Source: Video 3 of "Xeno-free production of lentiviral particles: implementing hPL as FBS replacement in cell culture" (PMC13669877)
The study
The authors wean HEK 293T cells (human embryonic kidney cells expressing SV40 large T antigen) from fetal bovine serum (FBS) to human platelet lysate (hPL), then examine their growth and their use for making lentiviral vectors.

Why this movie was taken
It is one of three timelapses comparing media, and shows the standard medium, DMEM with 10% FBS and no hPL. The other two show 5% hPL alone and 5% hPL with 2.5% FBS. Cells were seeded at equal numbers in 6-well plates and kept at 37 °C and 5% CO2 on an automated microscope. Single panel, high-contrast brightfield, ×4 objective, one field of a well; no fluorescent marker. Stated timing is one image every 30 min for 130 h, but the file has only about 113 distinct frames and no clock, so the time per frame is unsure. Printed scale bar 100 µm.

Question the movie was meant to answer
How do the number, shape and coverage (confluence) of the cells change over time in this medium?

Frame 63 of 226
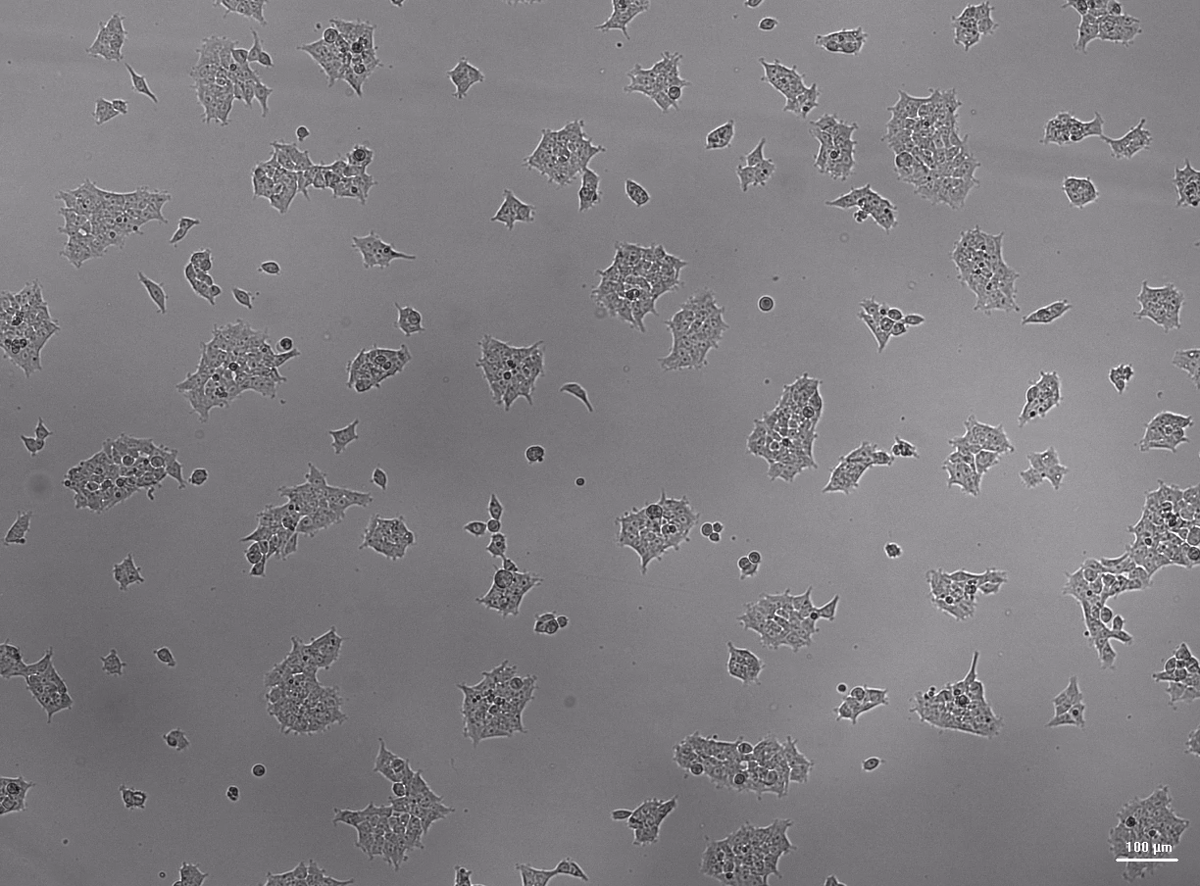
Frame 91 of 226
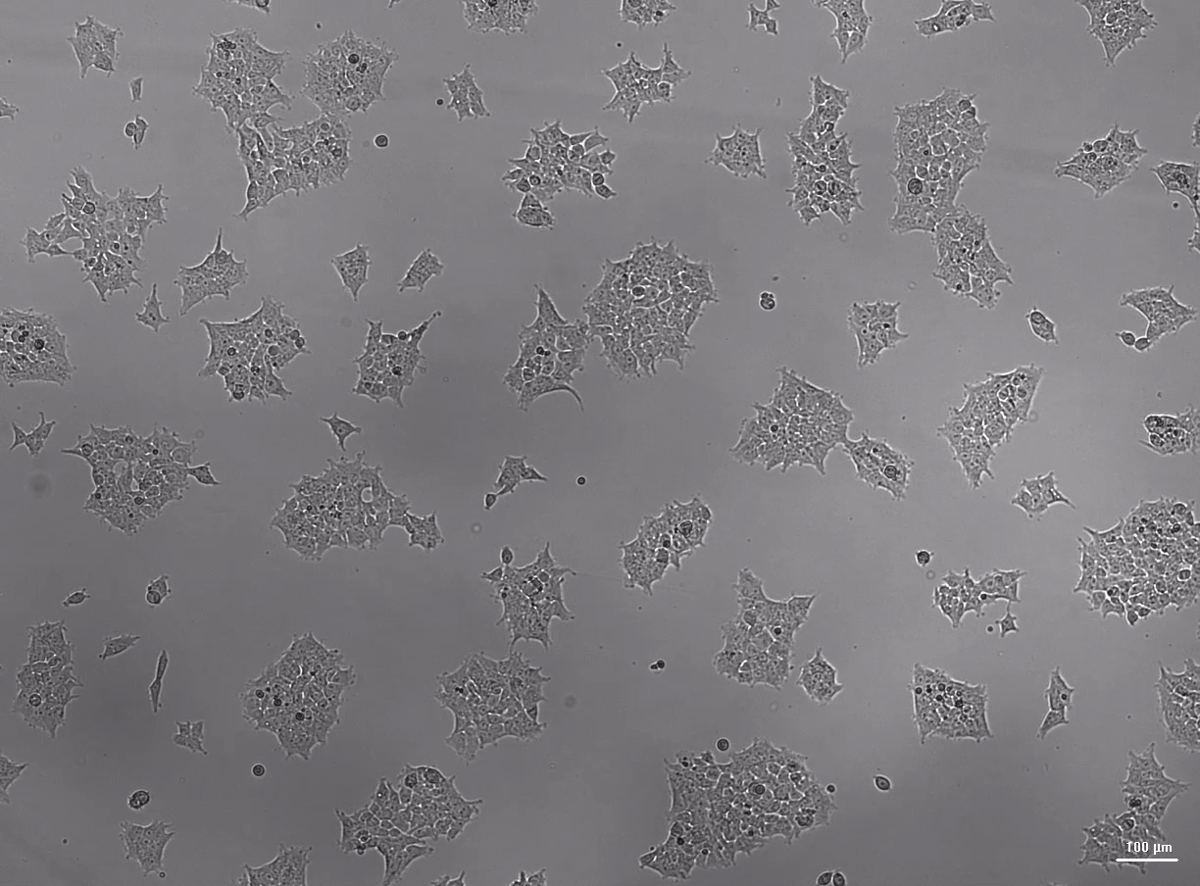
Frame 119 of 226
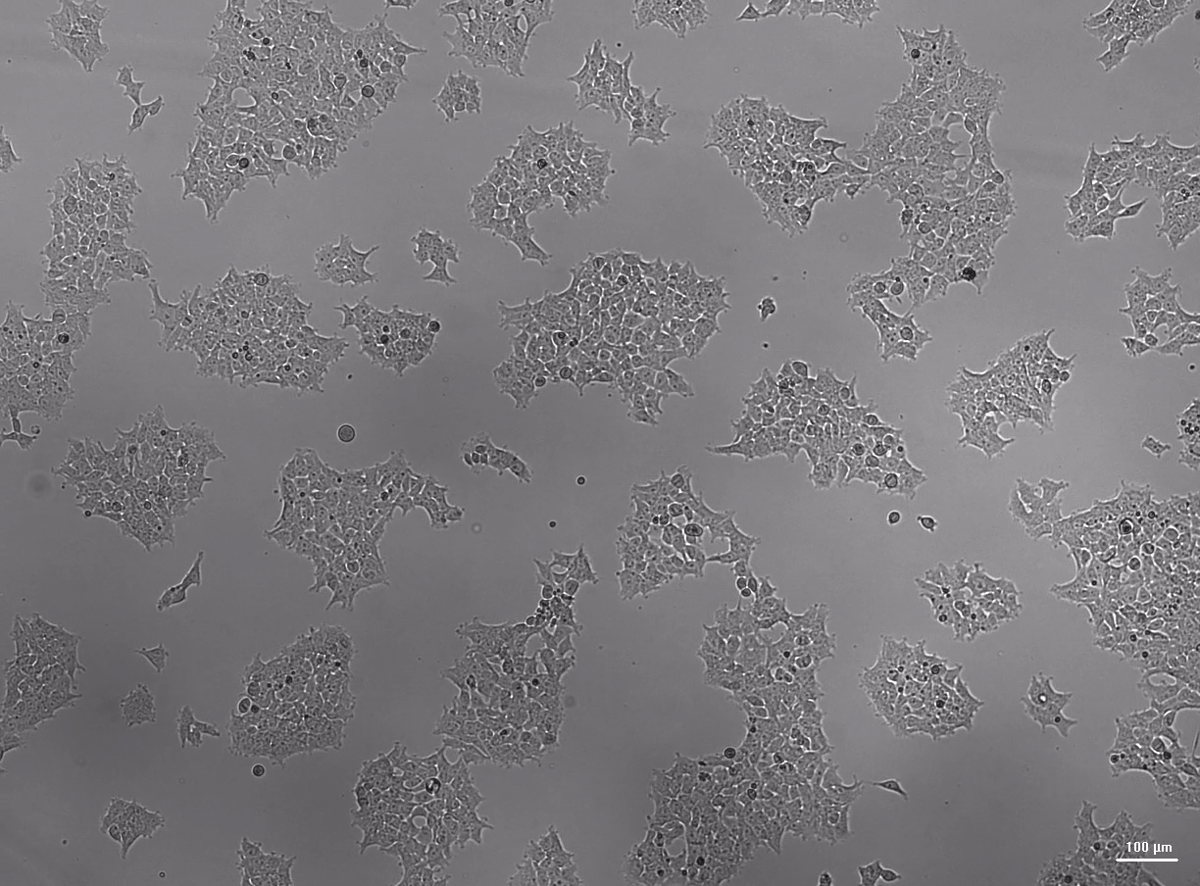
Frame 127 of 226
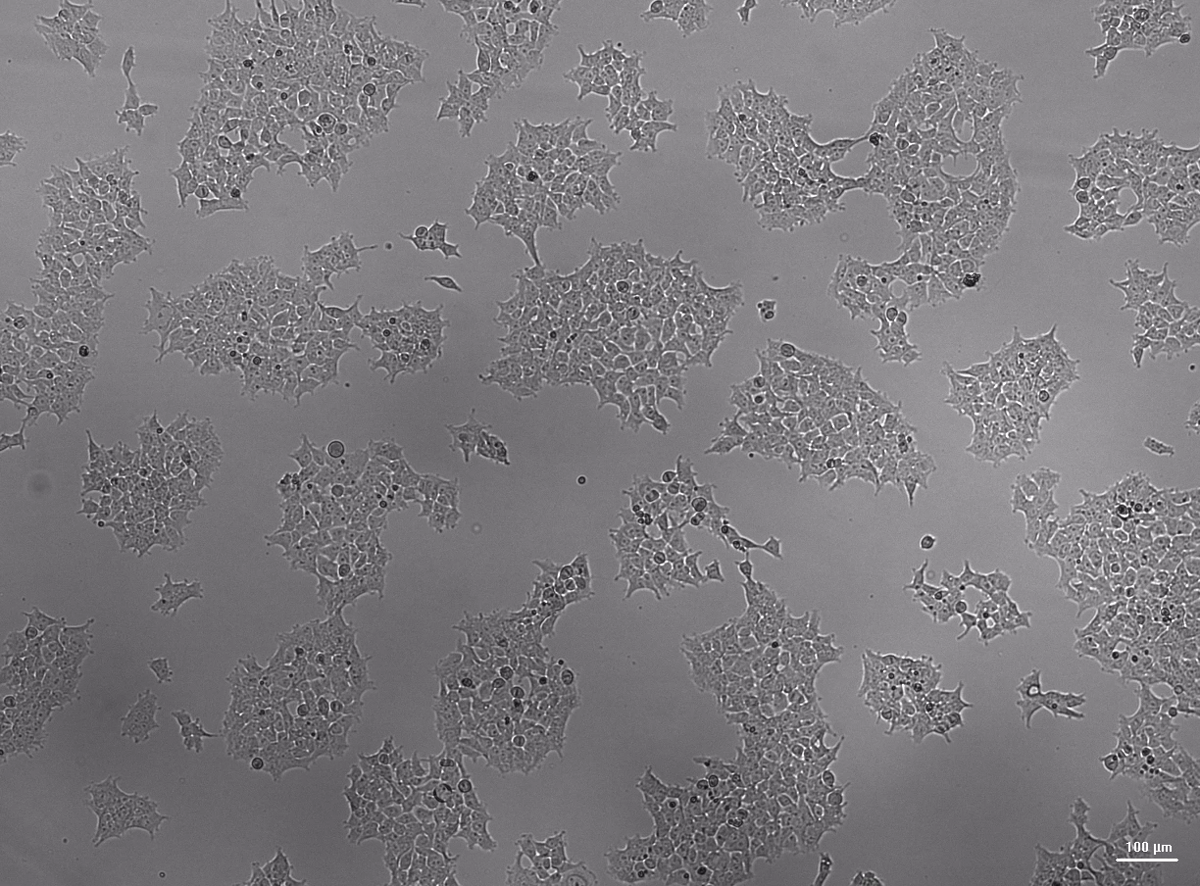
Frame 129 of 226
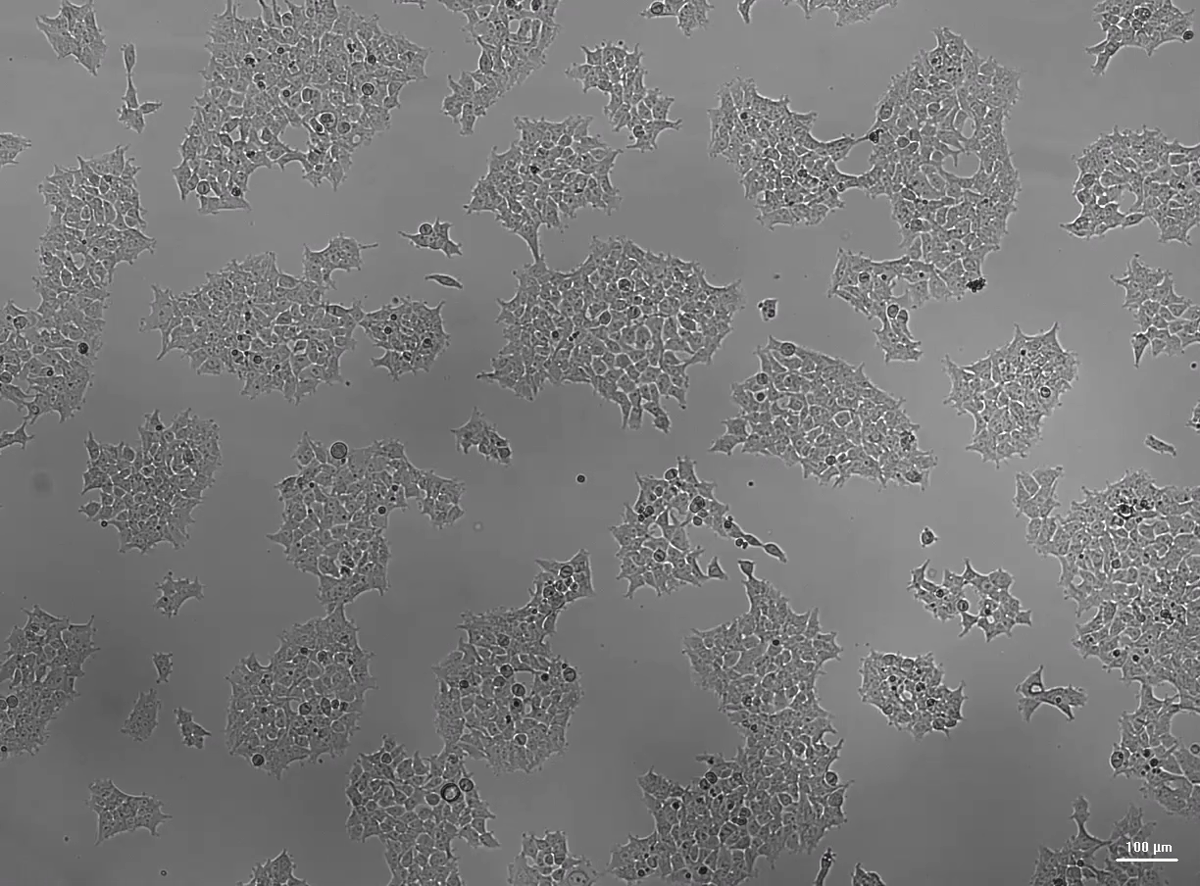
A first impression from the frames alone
One island hardly grows, hollows into a ring and breaks up while close neighbours expand. Seen: the island keeps roughly the same small footprint over about 35 distinct images while the round island just below it and the central colonies broaden clearly. It then gains bright internal gaps (116–122), becomes a ring (127–129) and is in separate fragments by 135. It shares medium and surface with its neighbours, so a field-wide shortage cannot explain it. Inference: its cells may divide less, die more or adhere less well to each other, and that state may be inherited within the island. If so, HEK 293T colonies differ in fitness or cohesion, which matters when weaning a line or picking producer clones. Chance in a very small colony remains possible.

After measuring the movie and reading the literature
A small cell island paused, caught up, split
One small island of human kidney cells paused in growth while carrying many dark, possibly dead bodies, then caught up, opened a hole and split; it exchanged cells with its surroundings, so it is no evidence for an inherited weakness.

The cause of this event is untested: cells could not be counted, there is no death marker, and one island cannot show inheritance. No source figure could be opened.

HEK 293T cells in 10% FBS grow as flat islands that widen and merge. The first reader saw one small island stay the same size, hollow into a ring and break, and suggested a less fit or less cohesive lineage.

The pause is seen but partial. The island's area went from 3364 px (frame 65) to 3574-3852 px (frames 101-103), while field cover rose about 1.5-fold. It was the slowest of 7-8 cleanly tracked islands above 2500 px, but only third to sixth slowest of 12-15 when all sizes are included. It then caught up: over frames 59-121 it grew 2.03-fold, the field 2.12-fold and the round island below 2.05-fold. So 'hardly grows while close neighbours expand' describes only part of the window, and the comparison island was itself slower than the field during the pause.

The ring is also seen. Gaps open at 111-117, a ring stands at 125-131 and pieces separate at 133-137. Holes are not special: at least 4 of 21 other islands have clear ones at frame 127, and gaps appear in both other media. The split is less common: 0 of 2 other holed islands followed here split, and one ring broke in 5% hPL. The pieces live on and join neighbouring sheets by about 147-167.

The island is not shown to be a clone. A pair of cells joined at 59-61 and one cell left at about 85-101.

One thing sets it apart. Dark round bodies, possibly dead cells, ranked first to third in density in 17 of 19 sampled frames. This speaks against pure chance, though the samples come from one island and the detector also marks cell edges. Cell loss plus the leaving cell could explain a pause (inference). An enlarged cell at the upper rim showed no division at 97-131, and a very large round cell appeared there at 135; its part is unknown.

The paper's text reports whole-field confluence, with a mask that fills holes, and no single islands. Colony differences in growth, and small colonies caused by progeny death, are known in other cells (PMC6856116; PMC5216406).

I judge this ordinary variation in a small mixed island with more than usual cell loss, at about 65%. A nuclear label and a death dye would test it.

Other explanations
1. Inherited low fitness of a clone (about 8%). For: persistent dark bodies, plateau. Against: at least two cells joined, so it is not shown to be one clone; it kept pace with the field over 59-121; fragments survive and merge. Inheritance untested.
2. Weaker cell-cell adhesion in this island (about 9%). For: it split, while 0 of 2 holed islands followed did; one cell left. Against: holes in at least 4 of 21 other islands at the same time; a ring broke in 5% hPL. Adhesion untested.
3. An enlarged, slowly dividing cell lowers growth (about 8%, may act with the main reading). For: a spread cell with a large nucleus and no division seen at 97-131; at the same rim a very large round cell appears at 135 and stays round to about 147. Against: identity across 131-135 is by position; it is one cell; a similar giant round cell is in Video2.
4. Piling up hides cell gain, or another cause (about 10%). Not excluded, since cells were not counted.
5. Field-wide shortage or imaging fault: rejected; neighbours grow and drift is small.

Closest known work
Nearest opened: PMC6856116 (in part): growth curves of 140 separate mesenchymal stem cell colonies sort into large, medium and small classes. Same: colonies in one dish differ in growth. Differs: cell type, cell counts, merged colonies excluded; no ring or break-up in the passages read.
PMC5216406 (opened in part): A431 colonies from single cells differ in size because progeny death differs, with similar doubling times. Same: death as a cause of small colonies. Differs: true single-cell origin, marker-sorted, fates tracked.
PMC13469578 (abstract opening only): spontaneous holes in MDCK monolayers from cell-generated stress. Differs: confluent sheet, modelling.
PMC6299096 (abstract opening only): sister cells share division and death fate in a colon cancer line; makes inheritance plausible, not this case.
Left as new: only the single HEK 293T example of pause, catch-up, ring and split.

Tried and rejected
The first hole detector missed the visible ring at 127-129, so its zeros are discarded. The second finds it but also marks faint edges; its 17 of 21 other islands with holes at 127 is an upper bound, and the 4 clear ones are by eye. A check gave no output. Slopes in a check after frame 113 are discarded (islands merged). Island break-up was not surveyed across the field. Cells were not counted. Time per image is unsure (about 1.15 h if 113 images span 130 h).

